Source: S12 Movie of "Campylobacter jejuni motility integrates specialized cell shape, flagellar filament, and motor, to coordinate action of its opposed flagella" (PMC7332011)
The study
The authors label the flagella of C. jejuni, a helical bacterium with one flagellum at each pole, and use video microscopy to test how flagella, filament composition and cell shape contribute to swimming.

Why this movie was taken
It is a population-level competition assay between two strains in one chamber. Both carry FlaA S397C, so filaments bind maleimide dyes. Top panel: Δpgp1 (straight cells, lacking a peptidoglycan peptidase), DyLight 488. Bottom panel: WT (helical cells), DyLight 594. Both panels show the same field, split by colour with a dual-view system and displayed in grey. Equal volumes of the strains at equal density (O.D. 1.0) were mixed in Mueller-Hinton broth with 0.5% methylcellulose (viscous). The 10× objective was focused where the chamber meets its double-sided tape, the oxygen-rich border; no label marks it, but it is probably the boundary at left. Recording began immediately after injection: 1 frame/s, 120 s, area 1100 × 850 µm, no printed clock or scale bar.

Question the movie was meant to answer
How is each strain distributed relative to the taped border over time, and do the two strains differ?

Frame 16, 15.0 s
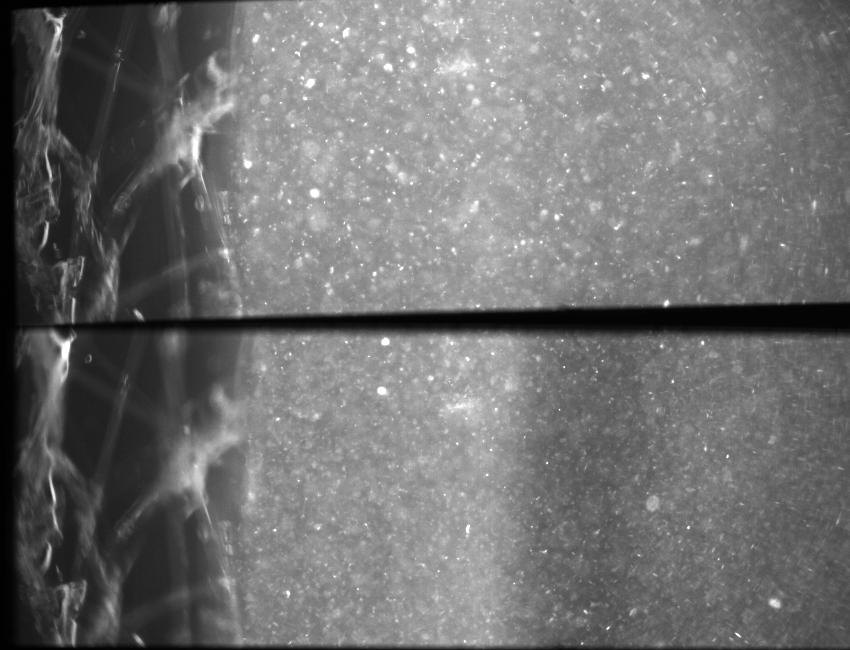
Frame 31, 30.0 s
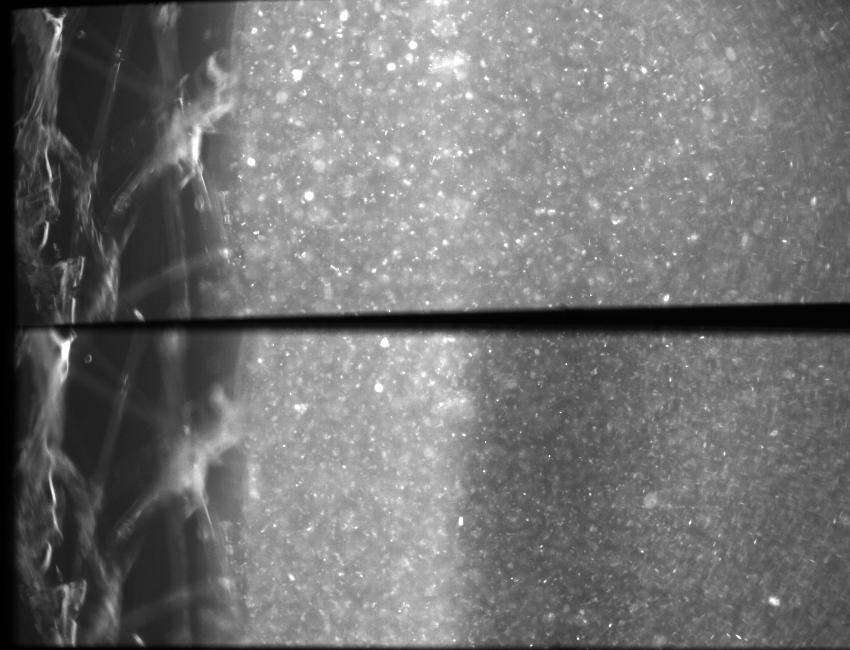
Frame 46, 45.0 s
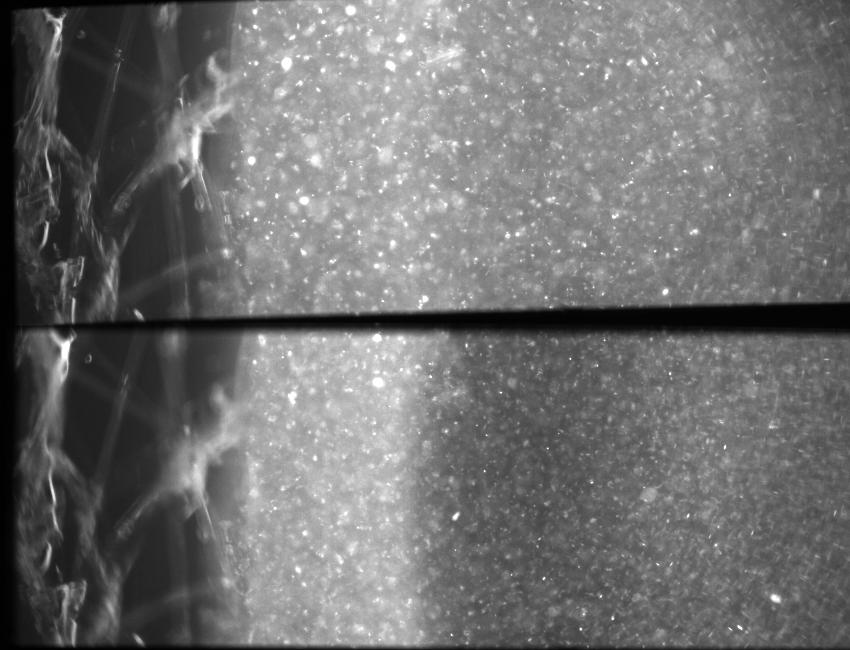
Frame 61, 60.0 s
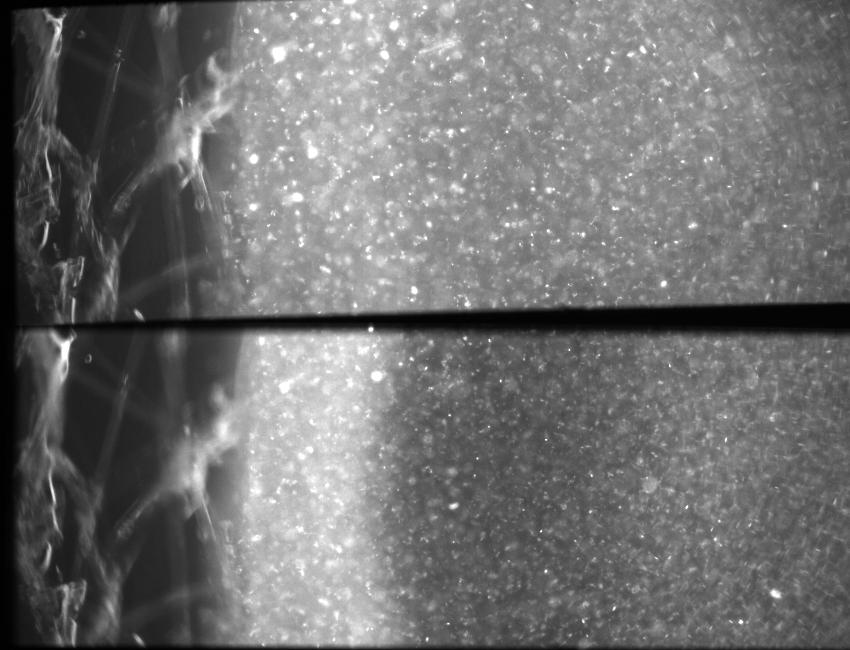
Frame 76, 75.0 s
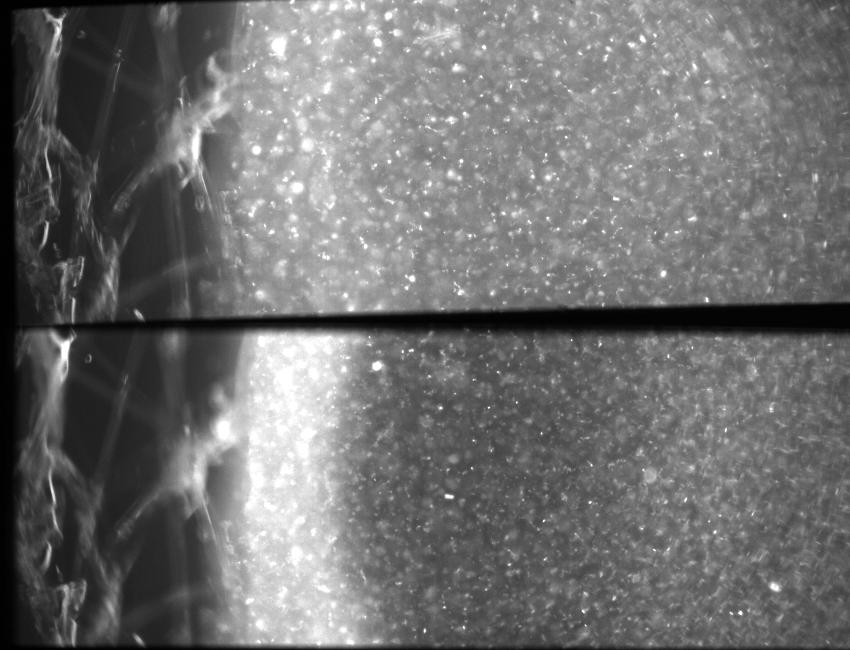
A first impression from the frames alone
Δpgp1 may split into a minority that keeps pace and a majority that stays. If all straight cells were uniformly slower, their front should fall steadily further behind. The notes put the lag at about 40, 35, 35, 60, 40 and 20 µm, so it does not grow steadily while the wild-type edge retreats more than 200 µm. The weak band moves at nearly the wild-type pace while about 70% or more of interior Δpgp1 signal stays put. That looks more like a difference in the fraction recruited than in speed. The responders could be cells with milder shape defects, suppressors, cells with two working flagella, or cells whose leading filament happens to be wrapped correctly. A slow retreating cue could also let a poorly steering population keep up by continual loss of stragglers.

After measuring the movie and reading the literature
Straight cells trail a moving cue; residue is motionless
In one movie the straight mutants' weak band stays a few tens of micrometres behind the wild-type band, but what remains behind looks mostly motionless, so the steady gap is not good evidence for a special fast minority among swimming mutants.

The deciding tests, a dye swap, oxygen measurement and single-cell tracking, cannot be run on this material, so what follows narrows the explanation rather than proving it.

The first reader saw that the weak band of straight Δpgp1 cells does not drop steadily behind wild type, and inferred a fast minority with a majority that stays. The lag is real in this one movie: Δpgp1 trails by 14-48 µm while wild type retreats about 330 µm. Across 8 strips it is positive in 94% of strip-times, and a significant increase appears in 1 of 8. It does rise in mid-movie before shrinking at the wall, and a small positive trend remains possible.

The inference is not supported. The retreating edge moves at about 2-5 µm/s, whereas Δpgp1 swims at 48 and wild type at 84 µm/s (S7C). Slower swimmers therefore need not fall steadily behind. Simulated uniform populations that steer weakly also trail without growing lag (10-31 µm), and two-class populations trail by -5 to 11 µm. No model fits every measurement: the two-class model resembles the raw residue as well as the uniform weak one does, and neither single bias fits both the faint crest and the clearance seen in S14.

The most useful control is S14, unlabelled Δpgp1 alone, free of dye effects (1 movie). It forms a real band. Behind it, the changing part of the image, our proxy for swimmers, falls by about 75-80%, while the static part does not rise. Most swimmers thus leave, and much of what stays was static from the start. Still, Δpgp1 clears less than wild type at matched settings, in line with the paper's stragglers.

In S12 the residue behind both bands is likewise nearly motionless. Why is untested. Oxygen starvation could stop cells, and static contrast rises during the movie, but settling does the same, S6 shows only slowing, and ΔcheY cells in S15 keep moving. Immotile or clumped cells are the simpler reading.

The two panels also share speckle (r=0.65, against 0.04 shifted), although the dyes are described as non-overlapping. Some wild-type signal may enter the mutant crest. If that were 20-25%, the lag would be 50-88 µm.

The paper already reports the thin swarm and stragglers. E. coli work explains how weaker chemotaxers ride at the back of a moving band and leak; mixed immune cells show that lag can also grow. What remains is a lag time course and a motionless residue. A responder minority stays possible, at about 10%.

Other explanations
1. Swimmers that fall behind are arrested by lost oxygen: about 15%. For: static contrast rises during S12, including WT at x=720 (17.7 to 55.7), and S6 shows slower swimming in the chamber middle. Against: S6 shows slowing, not arrest; settling into focus gives the same rise; S14 static power does not rise; and ΔcheY cells in S15, which cannot follow the cue, are still moving at frame 160 (changing power 15-23, from 29-32).
2. Pre-existing Δpgp1 responder minority among swimmers (reader's idea): about 10%. For: two-class model fits the raw residue. Against: most changing power leaves in S14; S7C speeds show no separate peak, though speed is not steering.
3. Top crest mainly WT signal (leak, dye exchange, mixed clumps): about 5% as the whole story. For: shared speckle. Against: unlabelled Δpgp1 alone makes a band.
4. Other, including focus, settling and unknown background: about 10%. Bleaching is unlikely (no loss at x>700); no duplicated frames. Late WT amplitudes are clipped (4% saturated pixels in that panel from 90 s).

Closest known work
PMC7332011 (source, opened): same bands and stragglers. 
PMC5988668 (opened passages), nearest for mechanism: E. coli of different chemotactic ability migrate in one band at one speed, poorer ones at the back and leaking; differs in species, attractant and no shape mutant. 
PMC8563000 (opened passages): weaker chemotaxers sit behind in a moving gradient and leak more; E. coli. 
PMC12403085 (opened passages): mixed populations in a self-generated gradient; less sensitive cells gradually lag, which is a case where lag does grow; immune cells. 
PMC5530802 (opened passages): C. jejuni shape heterogeneity and suppressors; no aerotaxis band. 
PMC8378850 (not opened; abstract only): self-generated hypoxia ring in Dictyostelium. 
Left as new: only the lag time course and the motionless residue in this assay.

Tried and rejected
My first account, that stragglers are mainly oxygen-arrested swimmers, was demoted after S14 static power did not rise and ΔcheY kept moving. The 40th-percentile clearance in S14 leaves out clumps, so a mean-based one was added. Steepest-slope edge: too noisy. Fibre-pocket leak slope 0.18-0.22: only a loose upper bound, since either strain can enter. Spot scatter gave no clean unmixing line. Top losses exceed gains about threefold, so no recruited fraction could be computed. A first simulation at 25 µm/s was replaced by one at measured speeds; a non-growing lag (8-19 µm) also appears without arrest, so lag says nothing about arrest.

